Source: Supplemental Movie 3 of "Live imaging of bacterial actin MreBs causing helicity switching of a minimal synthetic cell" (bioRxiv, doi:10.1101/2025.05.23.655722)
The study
The authors express MreB proteins from the helical swimming bacterium Spiroplasma eriocheiris in the wall-less minimal bacterium JCVI-syn3B. Earlier work showed that certain MreB pairs, including MreB4 with MreB5, can reconstitute helicity shifting in this cell. Here they label each MreB and test how the two differ.

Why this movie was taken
It belongs to a set (Movies S3-5) cited for MreB4 carrying a tetracysteine (TC) motif, a 12-residue tag that binds the dye FlAsH. Three constructs were made: tag at the N-terminus, at the C-terminus, or just after residue Y225. The text does not say which construct each movie shows; MreB5 is presumably co-expressed. The single panel appears to be phase contrast (cells dark on grey), with no fluorescence colour shown. Cells are normally allowed to adhere to glass in methylcellulose medium. The general capture rate is 30 frames per second, but the timing of this file is not stated. 147 frames; scale bar 10 µm.

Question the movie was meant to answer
What shape do cells with TC-tagged MreB4 have, and do they move or change shape over time, and if so where and how?

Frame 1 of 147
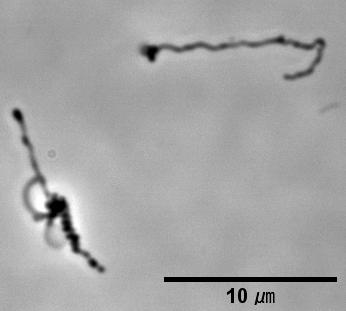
Wild-type JCVI-syn3B has no wall and no MreB, and its cells are normally roughly round, so the long, wavy filaments here are probably shaped by the added Spiroplasma actins. MreB proteins bind ATP and polymerize into filaments that lie along the membrane. In Spiroplasma, an internal ribbon containing MreBs and fibril protein holds the cell as a helix, and switches of handedness travelling along the body drive swimming. Earlier work showed that MreB4 with MreB5 can reproduce helicity shifting in syn3B, without the rest of that machinery. This movie probes whether MreB4 still supports shape and movement when it carries the TC tag; MreB5 is presumably present too.

At the start, one cell, or a chain of undivided cells, is drawn into a thin thread over 10 µm long. It has a thick body at one end, shallow waves about 2 µm apart, and a hooked far end, which fits a loose helix seen in projection. The neighbouring assembly combines a dense knot, thin loops, a thread and a tightly kinked, beaded stretch, so helical order varies along the membrane. Phase contrast shows cell mass, not MreB, and one frame cannot reveal handedness or motion.

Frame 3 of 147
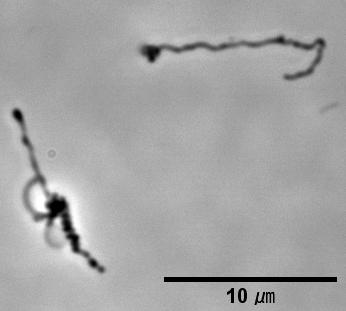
The thick body at the end of the long thread is where the cell changes most. Its single dense mass opens into a broader triangle with a distinct lower lobe and a second dark spot where the thread attaches. A wall-less body can deform or roll easily, so this probably reflects a small twist or rocking that turns a folded or lobed mass slightly; a slight focus shift could contribute to its paler look. Whether MreB filaments in the thread apply that torque, or the loosely held end is simply jiggling thermally, cannot be told from one small step.

The thread beside the body is not quite rigid: its first trough slides about 0.07 µm toward the body as the body opens. That is a small local bend or turn, which a tug from the tip could also produce. The farther waves and the hook keep their places, so no helicity shift is travelling along the cell yet. The neighbouring knot, loops and beaded stretch also hold still, as expected if they are stuck to the glass or stiffened by filaments.

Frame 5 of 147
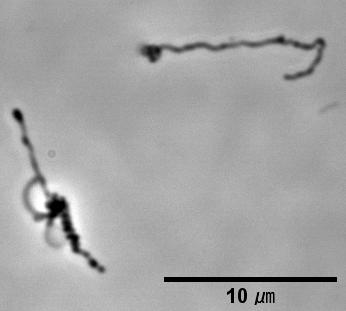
The thick body keeps rearranging while the thread it caps stays still, so the motion remains confined to this end. Its dark mass separates further into a patch beside the thread junction, a central patch and a lower lobe, with paler gaps between them. The lower lobe also rounds and edges toward the thread, by roughly a tenth of a micrometre or less. This supports the idea of a folded or coiled stretch of cell, or several joined lobes, slowly turning so that the parts overlap less. A small tilt out of focus could produce some of the paling.

The change builds across successive frames, which hints at a slow roll, but so small a displacement could still be thermal wobble of a loosely held end. If MreB4–MreB5 filaments were driving a helicity shift, the neighbouring waves should move or change pitch. They do not, and neither the hook nor the second assembly visibly responds.

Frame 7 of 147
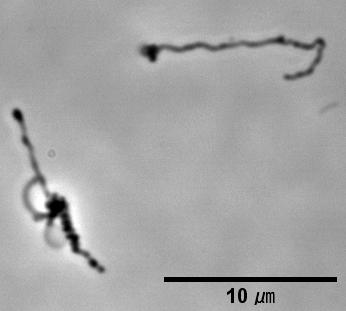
The thick body snaps back to a compact form, so its shape change is reversible. It is still open and lobed one frame before, then within a single frame its separate patches merge into one dense mass with a stubby lower lobe, much as at the start. The part beside the thread junction also pulls in, exposing the first crest of the thread. The lobes probably swing over one another again, stacking more cell mass in the light path. Since the thread's contrast is unchanged, a focus shift of the whole field is unlikely, although the body itself may tilt. The return fits either rocking back and forth or a coiled end that has turned far enough to show the same face again; one return cannot separate them.

A loosely attached, flexible end shaken thermally could do this, and so could MreB4–MreB5 filaments switching twist locally. The thread's second wave slips about 0.05 µm toward the body in these frames, but the farther waves and hook stay in place, so no helicity shift is seen travelling along the cell. In the second assembly the upper part of the kinked stretch, next to the knot, has just begun a very slight lean.

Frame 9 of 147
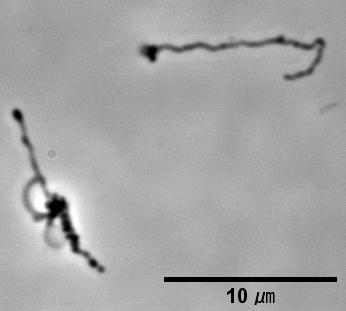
The thick body holds its compact form, so its movement has paused or fallen below what can be resolved. Its dense core and stubby lower lobe stay merged, and the paler side lobe facing away from the thread keeps its place, with only slight changes in its edge. After the abrupt closure, this looks like a folded arrangement that the body can rest in for a few frames. A flexible end could dwell this way between thermal kicks. MreB4–MreB5 filaments could also hold it there, but a pause this short favours neither.

The thread's crests shift by no more than about 0.02 µm and its hook does not move, so there is still no travelling helicity change. The second assembly is not completely rigid: the upper part of its kinked stretch, beside the knot, continues to lean toward the faint lower loop, by roughly 0.03–0.05 µm since the body began to close, while the knot, the loops and the far tail keep their places. So small and local a lean fits thermal bending of a stretch that is not stuck down, although filament activity there cannot be excluded.

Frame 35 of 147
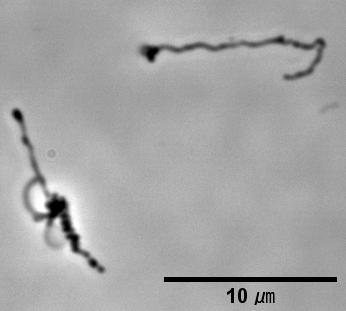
The thick body goes through three more rounds of opening and closing, one every eight or nine frames, so it probably passes through a recurring cycle rather than jostling at random. In the latest one it stays compact, opens over about four frames into pale-gapped lobes with a spot at the thread junction, then closes in about one frame. After closing, its core spreads back toward the junction and the lower lobe swings slightly away from the thread. The steps mostly come in the same order: the spot beside the thread darkens first, a pale gap ringed by cell follows, and the lobes then merge on the thread side. That order fits a small coil turning in place better than a hinge opening and shutting along one path.

The even spacing makes periodic force from MreB4–MreB5 filaments more plausible. A flexible, tethered end flipping thermally between folds would be expected to keep less regular time, but three rounds are few, and phase contrast does not show the filaments.

The thread's nearest trough jogs back and forth by under 0.1 µm, while the farther waves and hook keep their form. In the neighbouring assembly only the kinked stretch sways very slightly. Any switching therefore stays local, perhaps because adhesion or a stiff scaffold pins the rest.

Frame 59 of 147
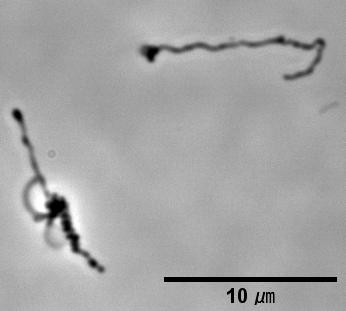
The thick body keeps time through three more cycles, seven to nine frames apart, and ends compact, with no lasting change in shape, so its movement is reversible. In the latest swing the dense core pales and separates into lobes over about two frames, stays open briefly, then darkens through a merged, intermediate shape over about two more. This corrects my earlier description of a consistently slow opening and one-frame closure: the timing varies, so that asymmetry cannot be used as evidence for a particular drive.

The order of shapes is more telling. In the middle of the interval it runs backward: the body closes while the spot beside the thread is still dark, then opens through the merged mass that usually comes with closing. In the last cycle it returns to the usual order. A coil that turns in place and sometimes reverses would look like this. Cyclic twisting by MreB4–MreB5 filaments is plausible, although the images do not show the filaments.

The thread's nearest trough swings about 0.1 µm toward the body as the body closes in the last cycle. The farther waves and hook persist, and the neighbouring knot and loops hold their form. The cells keep their helix-like shape without visible travelling helicity shifts or net movement.

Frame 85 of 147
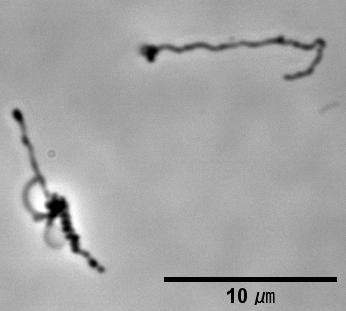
The thick body keeps cycling between open and compact shapes, with no growth, relaxation or net displacement: three more openings occur, eight or nine frames apart. In the latest cycle it stays open and lobed for about four frames, then closes within roughly one and stays compact for several more. This time it closes with the spot beside the thread still dark, the same shape through which it opened, so it rocks back along its path and does not pass on through the merged mass. The end can therefore turn onward or turn back, yet keeps nearly the same beat. So steady a beat is hard to get from random thermal flips, but it does not identify the motor.

The neighbouring part of the thread is not passive. Its first trough now lies about 0.06–0.08 µm farther from the body than at the last view, but it has moved back and forth over a similar distance in between, so this is one moment of a continuing fluctuation and not a lasting shift. A slight turn or bend of a helical thread would move its projected waves this way, and so would a tug from the moving tip. The distant waves hold still and the hook keeps its form, so no helicity shift visibly travels along the cell, and the neighbouring assembly keeps its shape apart from slight swaying of its kinked stretch.

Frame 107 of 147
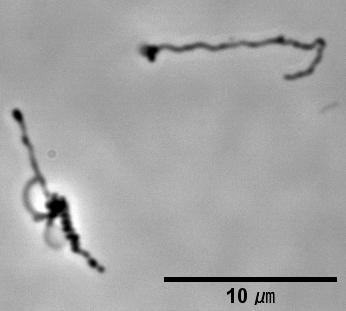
The thick body is still cycling, with three more openings about eight frames apart, and the adjoining thread now makes a larger movement of its own. In the latest cycle the body stays compact for several frames, separates into pale-gapped lobes within about one, then darkens and closes over roughly three, with the spot beside the thread still dark. Starting a frame or two before the body opens, the thread's first trough slides about 0.1 µm away from the body. It becomes shallower and broader by about 0.04 µm, stays so while the body is open, and has largely, though not fully, recovered as the body closes.

A rigid helix turning on its axis would mainly shift its projected waves, so flattening fits slight local straightening or tilting better. MreB4–MreB5 filaments changing twist or curvature near the tip could cause it, and so could thermal bending. Because the thread starts moving before the body opens, a simple pull by the opening body is a less likely cause.

The more distant waves, hook and neighbouring assembly keep their form, so the disturbance fades within about one or two waves rather than travelling along the cell as a helicity shift.

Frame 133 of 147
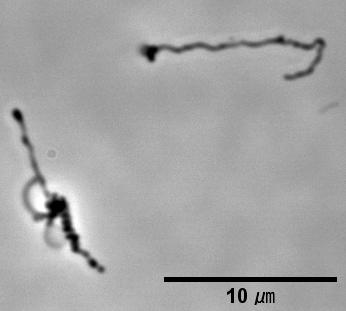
The thread next to the thick body makes its largest movement so far and then recovers, so its bending is elastic and reversible. Its first trough swings about 0.2 µm away from the body within two or three frames, while the body is closing from an open phase. The trough flattens as it did before, then deepens and bends sharply again over the next few frames. By the end it sits slightly nearer the body than usual, with the body back in nearly the same compact shape.

The body has opened three more times without losing its beat, eight or nine frames apart. In the first of these cycles its shapes ran backward, opening through a merged mass and closing with the spot beside the thread dark; the next ran in the usual order. The thread's big swings are not repeated each cycle and do not follow the body's state in a fixed way, so a simple tug from the tip is unlikely to be their main cause. Bending or turning of the thread itself, whether thermal or driven by MreB4–MreB5 filaments, fits better.

The distant waves and hook keep their form, so no helicity shift visibly travels along the cell. In the neighbouring assembly the kinked stretch beside the knot drifts sideways by about 0.04 µm, out of step with the body.

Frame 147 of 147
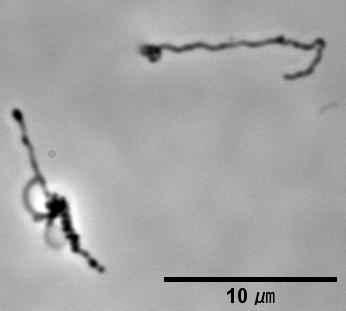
The thick body completes another cycle and ends open, and it looks more like a small coil turning in place than an end flipping between two folds. It darkens from open to compact over about two frames, stays compact for about three, then opens through graded steps over about three. Closing passes through a broad, merged mass, whereas opening first shows a separate spot beside the thread, then a pale gap ringed by cell. Most earlier cycles took the same differing paths, which fits rolling or circling in a preferred direction. A few retraced their path or ran backward, so the direction is not fixed.

Local twisting by MreB4–MreB5 filaments could drive this. Thermal motion alone should not keep so steady a beat, but phase contrast does not show what supplies the force.

The thread's nearest trough jogs back and forth by less than 0.1 µm. Farther waves, the hook and the form of the neighbouring assembly persist, although its kinked stretch leans a few hundredths of a micrometre and partly returns. Thus these cells keep a loosely helical shape with local, repeated motion, but no visible travelling helicity shift or net movement.

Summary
JCVI-syn3B has no wall and normally makes roughly round cells, so the added Spiroplasma actins, MreB4-TC and presumably MreB5, probably shape these filaments from beneath the membrane. In frame 1 one cell or chain is a thread over 10 µm long, with shallow waves about 2 µm apart. This is wider than the 0.7 µm pitch of Spiroplasma citri but close to the 1.8 ± 0.7 µm of mycoplasma cells given MreB1–5 (PMC9663586). The form persists to frame 147.

The thick body at one end cycles between a compact shape (frames 1, 7, 35, 107) and an open, lobed one (frame 147). It opens 18 times, every 7–9 frames, with a mean of 8.4. At the usual 30 frames per second, which is not stated for this file, that is about 3.6 per second. Random flips should give far more scattered intervals, and viscous drag at this scale stops passive ringing, so a driven coil or twisting tip fits better than thermal motion. Most cycles pass through their shapes in one order, a few retrace their path, and two run backward (around frames 40–48 and 108–116). This suggests turning with reversals. In an earlier study, partly attached syn3B cells carrying the Spiroplasma swimming genes also rotated their free part with some reversals (PMC9710875). The nearest wave fluctuates by about 0.1 µm, up to 0.2 µm around frame 126, without following the body in a fixed way. Distant waves stay still and the hook keeps its form.

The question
The movie answers it partly. On shape, these cells are long, wavy filaments, with a knot, loops and a tightly kinked stretch in the second assembly (frames 1 to 147). They look loosely helical, but handedness cannot be read from phase contrast. On movement, one cell changes shape repeatedly and reversibly at its thick end throughout. The second assembly's kinked stretch only sways irregularly by a few hundredths of a micrometre. Neither assembly is displaced as a whole, and no helicity shift visibly travels along the thread. Tagged MreB4 therefore appears compatible with elongated shape and local motion, whereas MreB4 fused to the bulkier mCherry gave no movement (PMC9710875). This is not proof that the tagged protein works: MreB5 alone can give helicity and kinks in Mycoplasma capricolum (PMC9663586). The movie cannot identify the tag position, show the filaments or prove that MreB drives the motion.

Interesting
1. The tip keeps a steady rhythm, with intervals varying by only about a twelfth. The second assembly in the same field does not share it, which argues against stage vibration. This could reflect cyclic MreB4–MreB5 switching. I am confident of the rhythm, but only moderately of the cause. The other tagged cells in Movies 4 and 5 wobble less and show no dominant rhythm, so it may be uncommon. Compare ATPase-dead MreB mutants and energy-depleted cells, filming faster to rule out aliasing.

2. Motion fades within one or two waves of the tip. Adhesion may pin the thread, or switching may start at the end and fail to spread. Confinement is clear; the reason is a guess. Free the thread from the glass by laser or flow, or vary coating and methylcellulose, and see whether waves then travel.

3. The second assembly's kinked stretch repeats far more tightly, at roughly 0.4 µm, than the 2 µm thread, yet only sways, with no rhythm. Helix-like shape may not suffice for regular motion, perhaps because MreB4:MreB5 ratio or filament packing differs. The contrast is clear, though the kinks could be beaded cell bodies. Image both labelled MreBs in the same cells, then use electron cryotomography.

